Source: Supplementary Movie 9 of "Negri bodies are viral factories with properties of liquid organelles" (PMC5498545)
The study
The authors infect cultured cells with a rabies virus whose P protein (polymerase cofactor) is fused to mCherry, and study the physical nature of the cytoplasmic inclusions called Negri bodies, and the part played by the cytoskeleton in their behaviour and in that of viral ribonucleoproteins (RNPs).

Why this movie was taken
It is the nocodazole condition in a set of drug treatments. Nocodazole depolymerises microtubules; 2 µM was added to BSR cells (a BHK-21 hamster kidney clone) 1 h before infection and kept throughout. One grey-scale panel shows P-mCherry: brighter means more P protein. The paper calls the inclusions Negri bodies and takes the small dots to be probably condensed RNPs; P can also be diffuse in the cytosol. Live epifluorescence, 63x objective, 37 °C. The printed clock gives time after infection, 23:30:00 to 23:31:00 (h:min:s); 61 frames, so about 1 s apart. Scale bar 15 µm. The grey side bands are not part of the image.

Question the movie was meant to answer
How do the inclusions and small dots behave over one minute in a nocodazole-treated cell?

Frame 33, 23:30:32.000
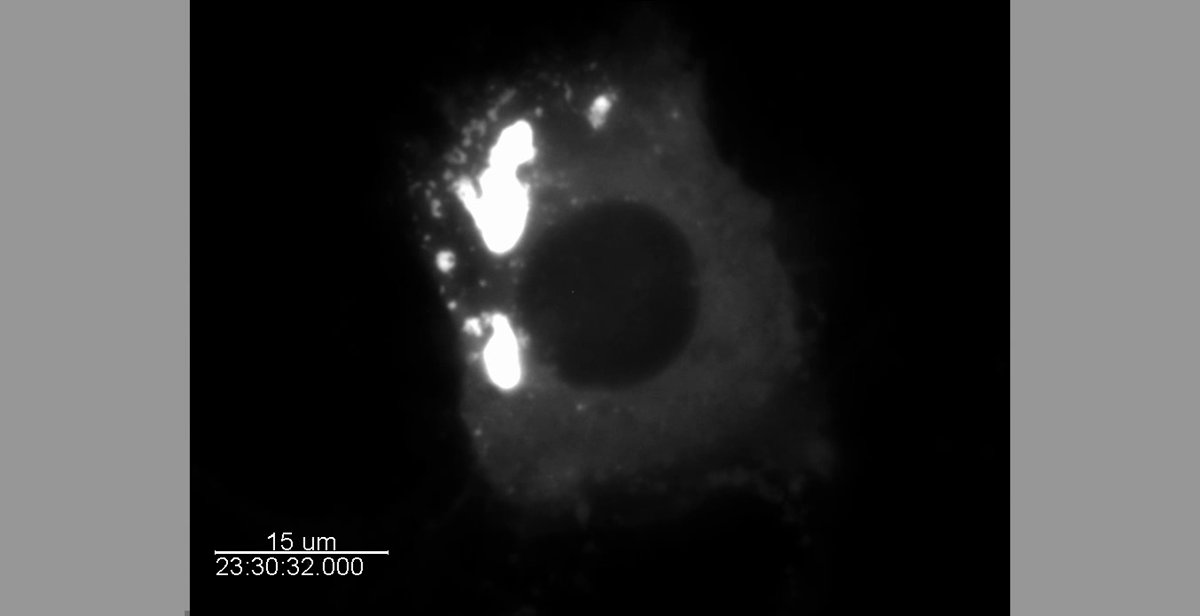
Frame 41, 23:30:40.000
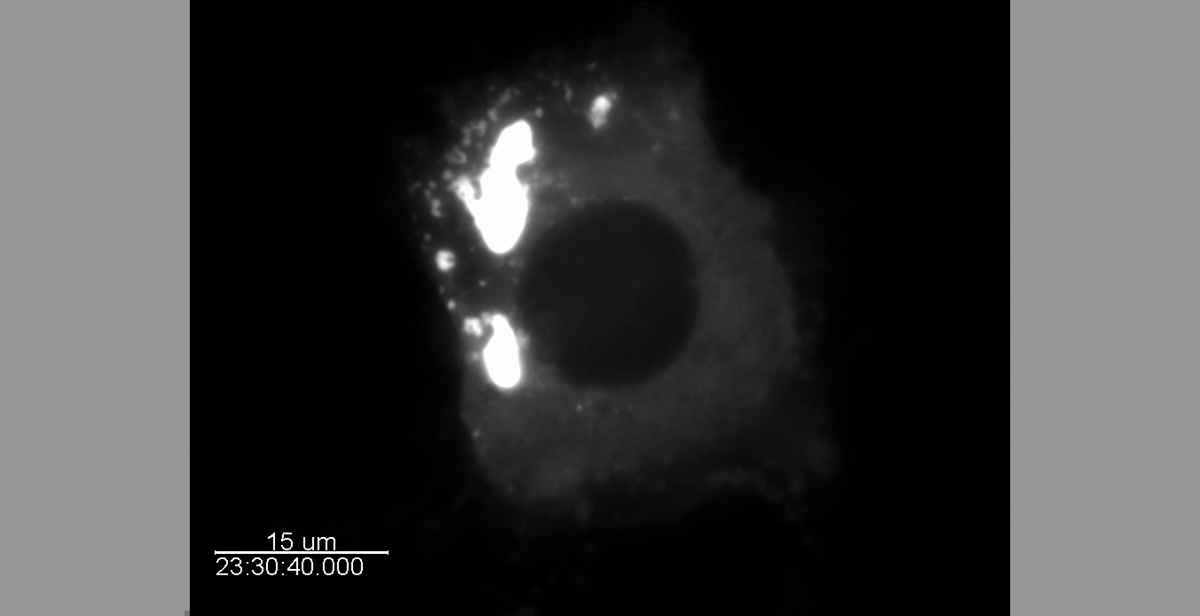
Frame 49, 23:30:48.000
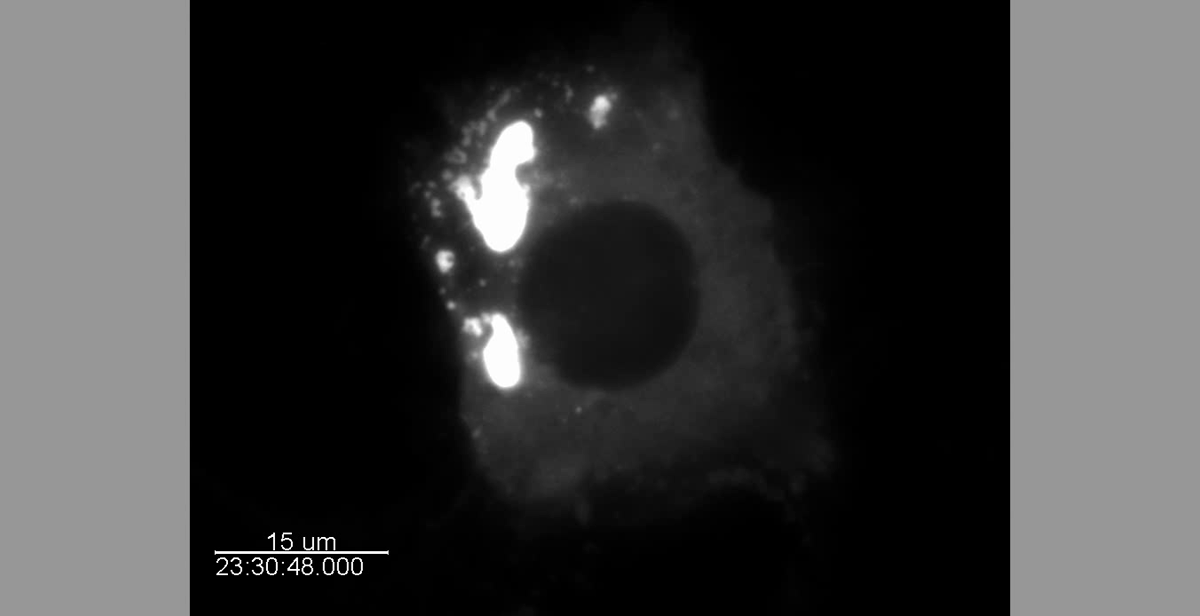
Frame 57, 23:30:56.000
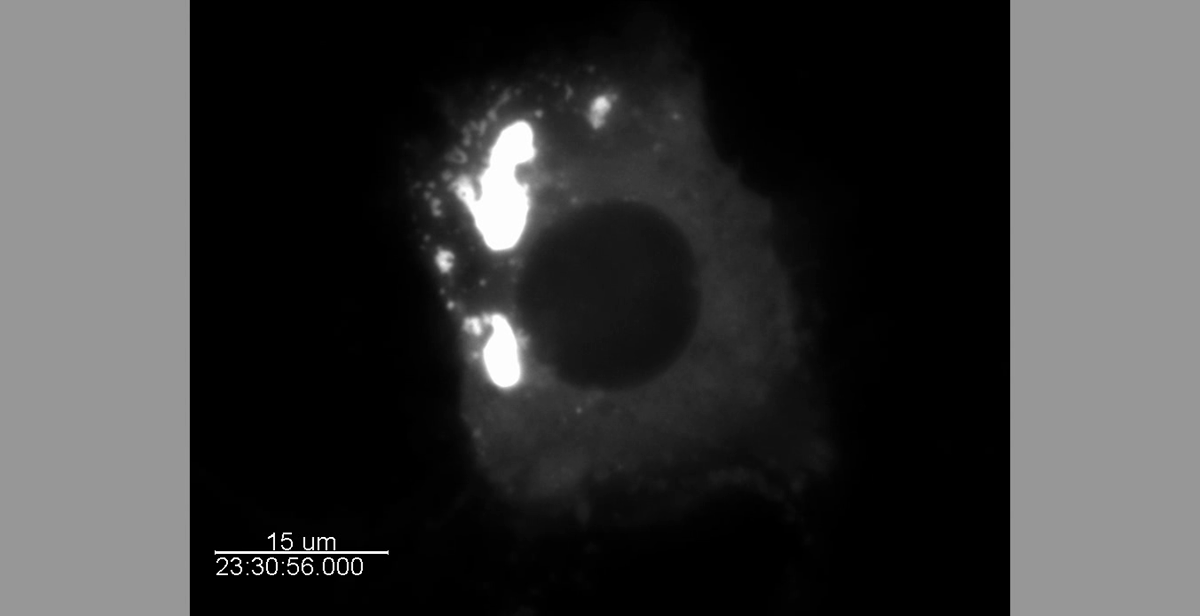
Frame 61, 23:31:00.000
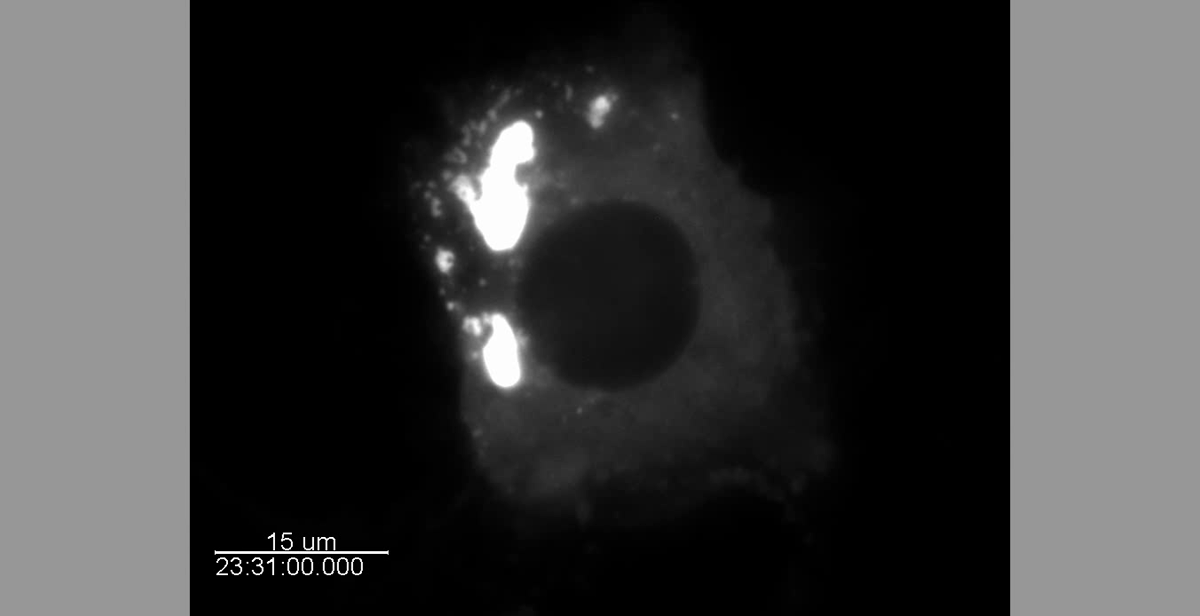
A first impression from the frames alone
A P-rich rod leaves a Negri body and reaches another inclusion at motor-like speed despite nocodazole. Frames: a faint spur and bump on the flank become a streak across the gap at 23:30:49-23:30:51, and a new spur then stays on the small inclusion. As measured in the notes, it covers close to 3 µm in about 3 s, while nearly all other dots creep by a fraction of a micrometre in the whole minute. Established: viral RNPs can leave Negri bodies and use microtubules, which nocodazole should remove. Inference: this is inclusion-to-inclusion transfer on a surviving microtubule, by actin, inside or on a moving membrane tubule, or by recoil of a stretched strand. It was seen once.

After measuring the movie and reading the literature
Virus particle shoots from inclusion despite microtubule drug
In one rabies-infected cell treated with a microtubule-dissolving drug, one small particle left a large viral inclusion, crossed about 3 micrometres in about 3 seconds and stopped against a smaller inclusion; the paper's Figure 5b already marks this streak as an ejection, but does not describe its speed or where it ends.

What cannot be tested comes first: this is one event in one cell, with no tubulin or actin label, no z-stack and no second nocodazole movie. Cause and true contact stay open.

Negri bodies are the liquid inclusions in which rabies virus builds its genome-protein particles (RNPs). In this cell nearly everything stands almost still for a minute, except once. From frame 48 a bump brightens on the flank of the large body. In frame 50 a streak is attached there, in 51 it lies in the gap, in 52 it touches a small inclusion, and from 53 to 60 a spur remains on that inclusion. It rises 10-24 grey levels where the same gap never exceeds 3.4 in frames 8-47. A search for directed movers finds this one event, against 0.1 when frames are shuffled; the same search recovers movers in untreated Movie 8 (33 against 11.4). The particle covers 3-3.5 µm at about 0.75-1.1 µm/s, from two intervals. The observation is confirmed.

Two parts of the description soften. The 'rod' is as long as one frame's travel, as a blurred dot would be; but fast dots in Movie 8 are only mildly elongated, so blur would need a longer exposure here. And docking in projection is seen, merging is not.

Untreated Movie 6 shows one like event: a streak on the body, then a round dot about 1 µm further out that slows. So this looks like an ordinary ejection, although that dot slowed and this one did not visibly do so.

The source paper settles most of the novelty. Fig. 5b, NCZ panel, is this cell, and its inset marks this streak as an ejection; removing frames 48-54 from my projection removes it. Figs 4 and 7 and the supplementary captions add no motion data and no tubulin control for the drug.

What remains is modest. The paper says ejected structures are not transported, and its speed plot has no nocodazole points. The marked particle moved at about the low end of untreated speeds until it met another inclusion. Because inertia is negligible at this scale (established physics), expulsion at the surface alone should not carry it 3 µm (inference). A surviving microtubule is my first guess; actin, a membrane tubule, strand recoil or passage above the body remain. RSV RNPs also lose almost all, not all, rapid movement in nocodazole.

So: real, already figured and named by the authors, with a small tension between their wording and one event.

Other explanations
All drive rivals are untested here (no labels).
1. Residual nocodazole-resistant microtubule with motor, about 40%. For: speed overlaps the low end of untreated RNPs (Fig. 5c about 0.9-2.0 µm/s by eye; Movie 8 mean 1.20); RSV RNPs lost 'almost all' rapid movement in nocodazole, not all; the authors' own Fig. 7 drawing keeps short microtubule stubs in +NCZ, though beside the nucleus. Against: no other dot uses such a track in this minute.
2. Actin, about 15%. For: filovirus nucleocapsid transport depends on actin (abstracts). Against: cytochalasin D leaves RNP speed unchanged, but not tested with nocodazole.
3. Membrane tubule or recoil of a stretched strand, about 20%. For: flank bump from frame 48, streak joined to the body in frame 50, faint residue on the flank in 52. Against: no strand is clear before frame 48.
4. Object passing above or below the body without contact, about 20%. For: saturated widefield image; a flickering spot moves along the body's arm in frames 42-46. Against: the flank bump coincides with departure.
5. Free diffusion, under 5%: 3 µm straight in 3 s needs about 1.5 µm²/s while most dots barely move.
6. Compression or display artefact: excluded by the multi-frame track, the null and the published still.

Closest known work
Nearest, opened: PMC5498545 (source). Same event pictured and named an ejection. Left as new: only its speed and its arrest at a second inclusion, against wording that ejected RNPs are not transported.
PMC9262236 (RSV, opened, passages): nocodazole abolished almost all rapid directed vRNP movements; allows rare residual movement, but no inclusion-to-inclusion transfer in the passages read.
PMC10939199 (VSV inclusion bodies and early endosomes, opened, passages): about 6.5% of early-endosome states stay directed in nocodazole against 22% in controls; endosomes, not RNPs.
Not opened, titles and openings only: PMC2881874 (Sendai vRNPs on vesicles), PMC7326962 (VSV RNP hopping), PMC7407605 and PMC6923871 (filovirus nucleocapsid-like structures).

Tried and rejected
Keyframe artefact: rejected. Drift or focus: static dots and inclusions hold their place. First chain count in Movie 8, without a null, gave inflated numbers; replaced by stricter linking and a shuffled null, where 3-frame chains are still mostly chance (131 against 100.5). First Movie 6 tracking merged the dot with the body's halo; replaced. Near-body transient counts in Movies 7 and 11: edge motion of the body, discarded. True rod shape: neither shown nor excluded.

